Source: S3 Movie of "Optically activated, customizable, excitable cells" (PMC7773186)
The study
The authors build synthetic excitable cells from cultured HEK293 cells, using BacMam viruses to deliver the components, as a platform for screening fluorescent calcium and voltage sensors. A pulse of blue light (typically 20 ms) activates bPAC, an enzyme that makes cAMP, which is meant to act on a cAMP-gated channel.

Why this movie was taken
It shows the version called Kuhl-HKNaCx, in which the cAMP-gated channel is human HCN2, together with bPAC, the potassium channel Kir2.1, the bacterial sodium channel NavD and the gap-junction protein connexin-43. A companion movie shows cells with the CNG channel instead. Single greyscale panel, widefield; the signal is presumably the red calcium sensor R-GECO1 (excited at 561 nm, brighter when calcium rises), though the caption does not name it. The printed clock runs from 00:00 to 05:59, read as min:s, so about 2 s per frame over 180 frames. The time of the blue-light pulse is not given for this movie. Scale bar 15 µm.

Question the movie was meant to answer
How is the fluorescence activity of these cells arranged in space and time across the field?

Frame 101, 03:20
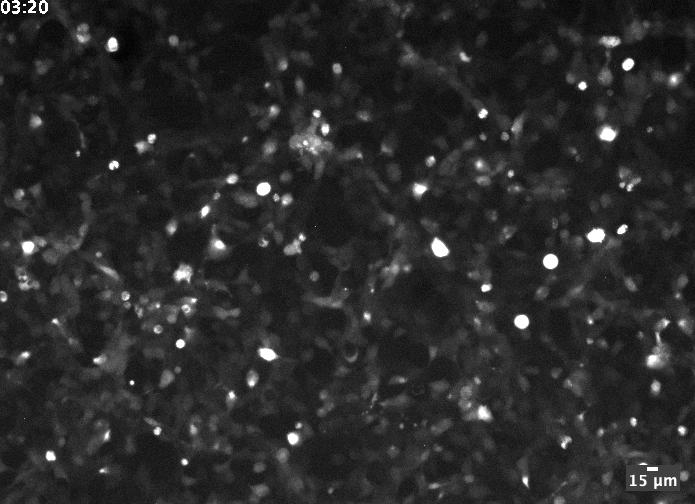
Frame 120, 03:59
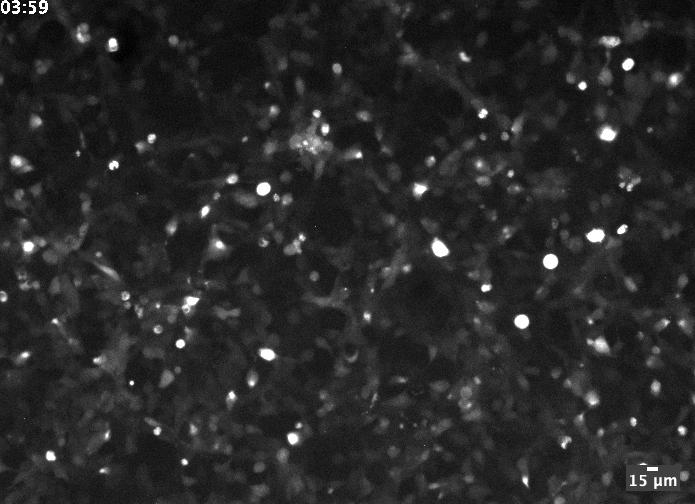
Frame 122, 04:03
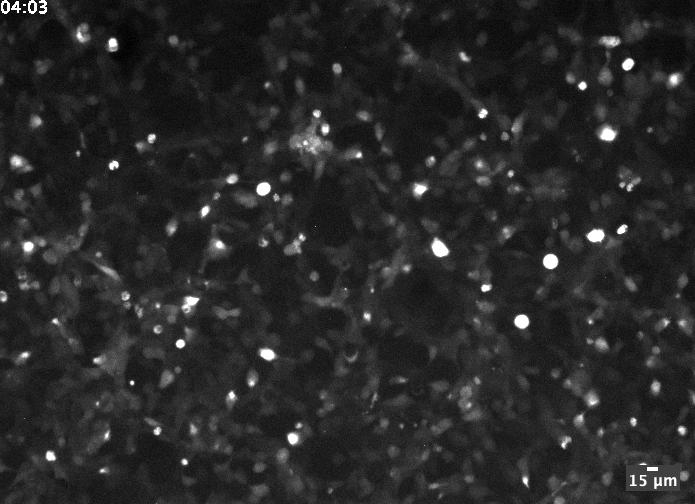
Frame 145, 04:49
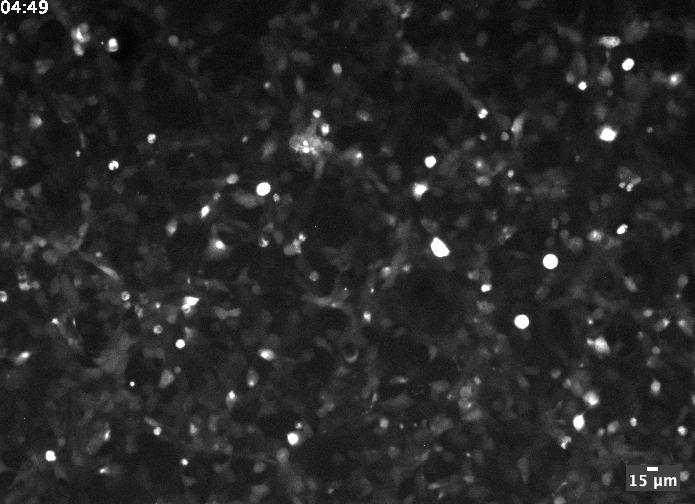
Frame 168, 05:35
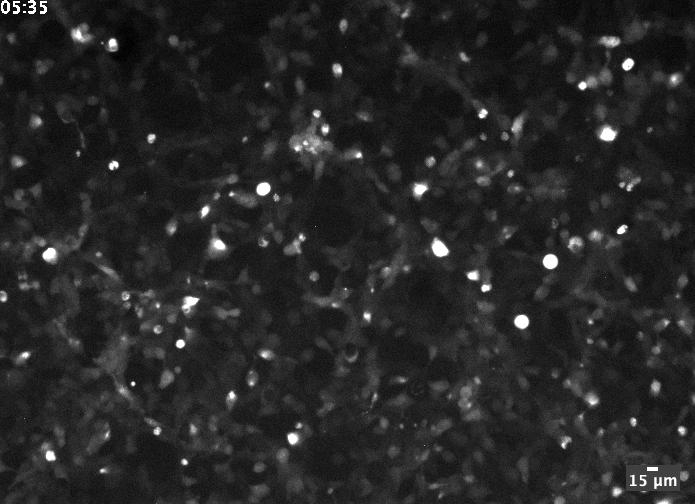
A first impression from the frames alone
A second presumed blue pulse, two minutes after the first, recruits only a small fraction of the layer. Seen in frames: a one-frame, field-wide brightening of dim cells occurs at 02:00 and again, at similar size (about 6-7%), at 04:01. Several hundred cells follow the first, but fewer than one in ten of that number follow the second, although single cells still reach full brightness. Inference: the sensor works and light probably arrived, so something between light and calcium was exhausted, desensitized or inactivated. Candidates are unrefilled stores, sustained depolarization that inactivates NavD, depressed HCN2 drive, or less bPAC output. By the notes, the companion CNG movie also shows a weaker second response, which would point to a step shared by both versions rather than to HCN2. For a screening platform this limits how often one dish can be reused.

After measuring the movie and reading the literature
Second light pulse barely wakes the cell layer
In one movie of engineered kidney cells, 326 of 493 measured spots lit up with calcium after a first blue flash but only 60, about 25 of them expected by chance, after an equal-looking second flash two minutes later.

The cause of this effect is untested: cAMP, voltage and store calcium were not recorded with calcium, and no stimulus log is given. What follows separates the count from the inference.

In this layer of engineered HEK293 cells, blue light should make cAMP, which should act on HCN2 and raise calcium. The movie holds two one-frame, field-wide flashes, at frames 61 and 121, two minutes apart. They fit direct photoactivation of R-GECO1 by blue light, which the Methods acknowledge and which decays in about a second in purified protein. The flashes are 8.3% and 8.9% of cell signal, so light probably arrived equally.

Calcium differs sharply. After pulse 1, 326 of 493 ROIs rise by more than 30% within 30 s; after pulse 2, 60 of 493, over a pulse-free floor of about 25. Net recruitment is 11% of the first, falling to 2% for very large rises. The first reader's 'fewer than one in ten' is close. The CNG companion gives 151 then 33 of 333 (net 14%). A third movie has no second field rise at five minutes but only 10 then 5 of 88 ROIs, too few to lean on.

Fig 1C shows cAMP rising again as strongly at the same spacing, in other cells. This argues against spent bPAC, and loss in both HCN2 and CNG movies argues against HCN2 alone. I therefore favour a block after cAMP, perhaps slow recovery of calcium release, as known for HEK293 spikes; cAMP can recruit a separate store there.

Several results cut against that. Spontaneous events were about twice as common after pulse 1 as before. First non-responders were not recruited by pulse 2. Without CNG a first burst is still plotted, but without HCN2 it is diffuse, so the added channel may matter. One well of ten in S10C answers the second pulse more strongly, and some rows of S7C answer it too. Adaptation to lingering cAMP remains a strong rival, and NavD is only weakly argued against.

The effect is in the source paper, unremarked: S8C plots it for this construct, S6C, S7C and S10C for CNG cells. Second bursts return in some wells at about 500 s (S9D). What is added here is the count and the light check. For a user, one well at a two-minute interval should not be assumed to give a second coordinated burst. A decisive test would record cAMP and calcium together at intervals from 1 to 15 min, with and without bath calcium, with a store-release challenge before pulse 2.

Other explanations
1. Lingering cAMP or adaptation to it: about 30%, overlapping the block above. For: in Fig 1C cAMP is still about 1.04 at the second pulse, and calcium rises in seconds while cAMP climbs for over a minute. Against: the second cAMP rise is as large; S4 shows no field response at 5 min (few cells). Needs cAMP and calcium in the same cells; not available.
2. Less bPAC output or weaker light: about 10%. Against: equal flashes in 3 of 3 movies, Fig 1C. Caveats: the flash may saturate with dose, so it is a proxy; Fig 1C used less bPAC virus (5e7 v 8.6e7) and no channels. No stimulus log.
3. HCN2 desensitization alone: about 5%. Against: loss also in the CNG movie.
4. NavD inactivated by sustained depolarization: about 10%. Against: calcium baseline returns (0.99); S5C [K5e9]:[N0] has early peaks without NavD, but those cells carry CNG, have few peaks and received one pulse, and [K1e8]:[N0] is diffuse, so this is weak. Voltage not recorded.
5. Bleaching, focus, sensor failure: under 3%. Against: flash intact, no drift, single cells still bright.
6. Second-pulse events all spontaneous: against in S3 (60 v maximum 27) and S2 (33 v maximum 19); not excluded in S4.
S1 Fig (no bPAC) is two traces in Kuhl-CK cells; the right one shows small bumps after both pulses (about 5 units in 2800), so it is a thin control.

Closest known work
Nearest: PMC7773186, the source (opened): plots the same loss, without comment. Left as new: the per-ROI count, the within-movie light check, and the comparison with Fig 1C.
PMC12373179 (opened): HEK293 IP3-evoked spikes are followed by refractoriness and slow recovery from global negative feedback. Differs: carbachol drive, no light or cAMP pulse.
PMC5276804 (opened): in HEK293, cAMP from PTH unmasks sensitive IP3 receptors in a separate store. Differs: PTH alone gives no calcium signal, so basal IP3 would have to be assumed here; no repeat pulse.
PMC3586699 (opened): R-GECO1 reversibly photoactivated by 488 nm, half-lives 0.56 and 0.94 s; explains the one-frame flash.
PMC6153602 and PMC5071848 (not opened): leads only.
Eight searches of titles and abstracts found no paper on loss of the second calcium response to repeated bPAC pulses in HEK293 cells.

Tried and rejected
Sparing of first non-responders (would point to refractoriness caused by firing): not found; second responses lean to first responders in S3 (49/326 v 11/142, p=0.035), not significant in S2 (19/151 v 14/164, p=0.27) or S4 (2/10 v 3/69, p=0.12). Background events are included.
Full-size events between pulses as proof of refilled stores: 11/326, 15/151, 0/10; undecided.
Slower second latency: S3 only (6 v 17 s); S2 8 v 8 s; S4 9 v 12 s; not claimed.
Background windows in a check that overlapped a pulse: discarded. Flash in darkest pixels: not used.
Withdrawn from my first draft: that neither HCN2 nor any added cAMP-gated channel is needed, and that a well needs eight minutes to recover; the figures do not carry either.

